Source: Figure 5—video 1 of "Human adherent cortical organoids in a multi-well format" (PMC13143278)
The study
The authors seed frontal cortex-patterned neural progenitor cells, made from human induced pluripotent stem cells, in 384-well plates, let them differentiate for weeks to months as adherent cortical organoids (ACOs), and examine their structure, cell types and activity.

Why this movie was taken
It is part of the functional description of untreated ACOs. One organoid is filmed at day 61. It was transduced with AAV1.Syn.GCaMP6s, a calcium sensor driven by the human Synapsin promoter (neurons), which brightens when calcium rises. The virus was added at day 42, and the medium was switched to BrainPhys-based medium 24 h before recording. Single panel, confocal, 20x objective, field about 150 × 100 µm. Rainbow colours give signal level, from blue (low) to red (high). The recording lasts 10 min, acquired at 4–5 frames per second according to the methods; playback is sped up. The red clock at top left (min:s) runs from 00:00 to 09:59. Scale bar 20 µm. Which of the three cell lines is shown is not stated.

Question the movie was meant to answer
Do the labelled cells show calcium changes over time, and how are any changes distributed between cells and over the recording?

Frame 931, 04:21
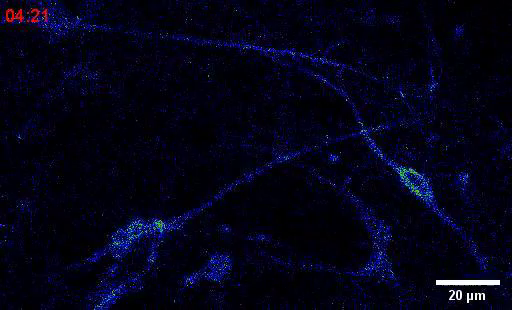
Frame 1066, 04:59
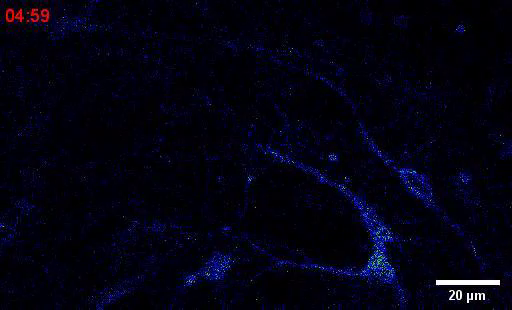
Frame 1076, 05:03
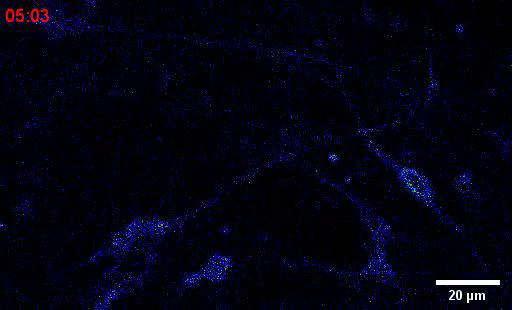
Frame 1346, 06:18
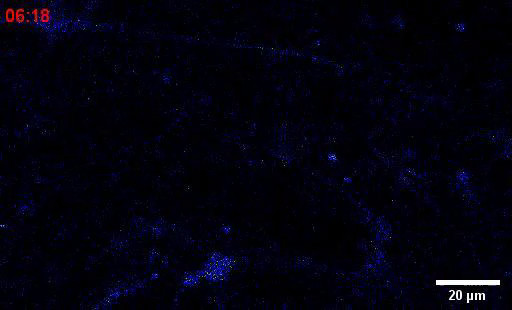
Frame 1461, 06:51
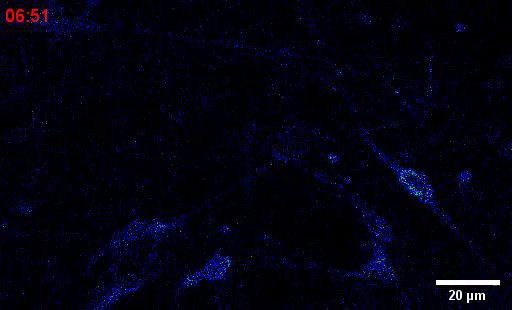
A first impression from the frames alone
The dim centre of the soma, probably the nucleus, seems to fill in late in a burst after the rim has risen. Seen: close to burst onset this soma is a ring with a dim centre (00:00, 02:17, 03:33, 04:21, 08:34). About three to four seconds into a burst the soma looks evenly filled (05:03, 06:51, 07:51, 08:37). The pair 08:34 (ring) and 08:37 (filled) falls within one burst. The notes treated the dim centre as fixed nuclear exclusion. Known: calcium can spread from cytosol to nucleus and clear more slowly there, and nuclear calcium drives activity-dependent transcription. Inference: some GCaMP may be in the nucleus and report a delayed, longer nuclear transient, so each network burst could deliver a nuclear signal. Against it: 00:51 still looks ring-like and 05:42 looks fairly filled early. Photon noise, light from above or below the nucleus, or faster clearance at the rim could give the same look.

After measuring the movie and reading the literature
The nerve cell's dark centre barely fills late
In one filmed nerve cell the dark middle stays dark and follows the edge of the cell body within a fraction of a second; the late filling is mostly a colour-scale and noise impression, although a small slow part cannot be ruled out.

The first reader saw a spindle-shaped neuron as a hollow ring at burst onset and an evenly filled soma seconds later, and suggested a late nuclear calcium signal. Tests on raw frames, a nuclear marker and a second ringed cell could not be run; this is one cell in a colour-mapped, compressed movie, at every fourth frame.

The appearance is partly real. The ring contrast in visual brightness weakens during a burst: the centre/rim ratio goes from 0.49 at onset to 0.62 three frames later, in 8 of 12 bursts (p=0.034, uncorrected). But the centre does not fill. In 8 of 8 kept frames around the four 'filled' times it remains dimmer than the rim, at 0.54-0.63 of it; the burst frames called rings span 0.48-0.76.

Nor is there a clear delay. Averaged over bursts, rim and centre fall together (0.82, 0.54, 0.32 and 0.83, 0.52, 0.30 in the three frames after the peak); they peak in the same frame in 8 of 12 bursts, the centre one frame later in 3 and earlier in 1. Cross-correlation lag is near zero. The strongest test compares the centre during decay with the centre during rise or solo-event peaks at equal rim brightness, so that the non-linear palette cancels. The difference is 2-5% of the centre's amplitude. A whole centre lagging by 0.3 s would give 11-15%, by 1 s 33-38%. Late filling as the main centre signal is therefore excluded for this cell.

A small slow part is not excluded. All six versions of that test are positive and three have intervals above zero (blue +4.1%, neuropil-subtracted sum +3.4%, blue +4.9%), which is the size expected if a quarter of the signal lagged by 0.5-1 s. Against it, only 3 of 6, 4 of 8 and 3 of 5 testable bursts are positive, one half of the rim shows up to +2.1% by itself, and the centre does not outlast the rim in the mean.

The likely main cause is display. At burst peaks the rim passes from blue to cyan-green, which looks far brighter, while the centre stays blue: luma ratio 0.49 at burst peaks, 0.55 in decay, 0.57 at the early but dim solo peaks. A simulated rainbow palette gives the same direction, with an assumed palette. Grain and compression probably add to it. That the centre is nucleus, and whether its light is nuclear or out-of-focus cytosol, is inferred.

The paper plots one trace per cell and, in the passages and figure seen, does not separate centre from rim. The nearest opened work found no delay across the nuclear envelope in hippocampal neurons (PMC1950097), which agrees with this cell. Nothing new remains.

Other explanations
1. Delayed nuclear transient supplying the main centre signal. For: luma ratio rises late (8 of 12, p=0.034). Against: peak lag +1 in only 3 of 12, no cross-correlation lag, matched-brightness effect 2-5% instead of 11% or more. Under 3%.
2. Minor delayed component (about a quarter of centre signal, tau 0.5-1 s; simulated effect 4.3-7.6%). For: small positive effect in all scalars, CI above zero in blue and in two neuropil-subtracted versions. Against: only about half of bursts are positive; a rim half shows up to +2.1%; the centre decays slightly faster, not slower, in the mean (.18 vs .22 at +4 frames). About 12%.
3. Photon noise and compression hiding the ring in dim frames. For: grain and blocks visible. Contribution not quantified.
4. Nuclear signal in step with cytosol. Consistent with PMC1950097; cannot be told from out-of-focus cytosol here.
5. Drift or focus. Against: drift under 0.3 px; ring shape kept in rise, peak, decay and solo averages.
6. Faster clearance at the rim. Against: the rim does not decay faster than the centre.

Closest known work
PMC1950097 (opened, passages read) is the nearest: in hippocampal neurons, uncaged calcium crosses the nuclear envelope with no measurable delay and similar kinetics on both sides. Same: centre and surrounding cytosol move together. Different: uncaging in hippocampal neurons, versus spontaneous bursts with GCaMP6s in a human organoid, with the nucleus not marked. Nothing new is left beyond one more compatible cell.
PMC2718706 (not opened; abstract in search): nuclear calcium drives activity-dependent genes; background only.
PMC2262942 (opened by keyword, no match for 'nucle'): no help.

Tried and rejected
An earlier blue-channel estimate of opposite sign (-3.6%, p=0.23) did not hold: with better phase groups it is +4.9%, so it is not used as evidence against. Real-structure controls are weak: the first hysteresis version separated dendrites from rim in the sum (p=0.011, 0.023) but not in blue or luma; in the final version only dendrite 2 in the sum does, marginally. Sensitivity therefore rests on injected lags. Cross-correlation does show dendrites (-0.12 s) and neuropil (-0.39 s) ahead of the rim. Inside the rim, innermost shells against the peak shell showed no hysteresis in any scalar. The lower-left cells have no clear ring.

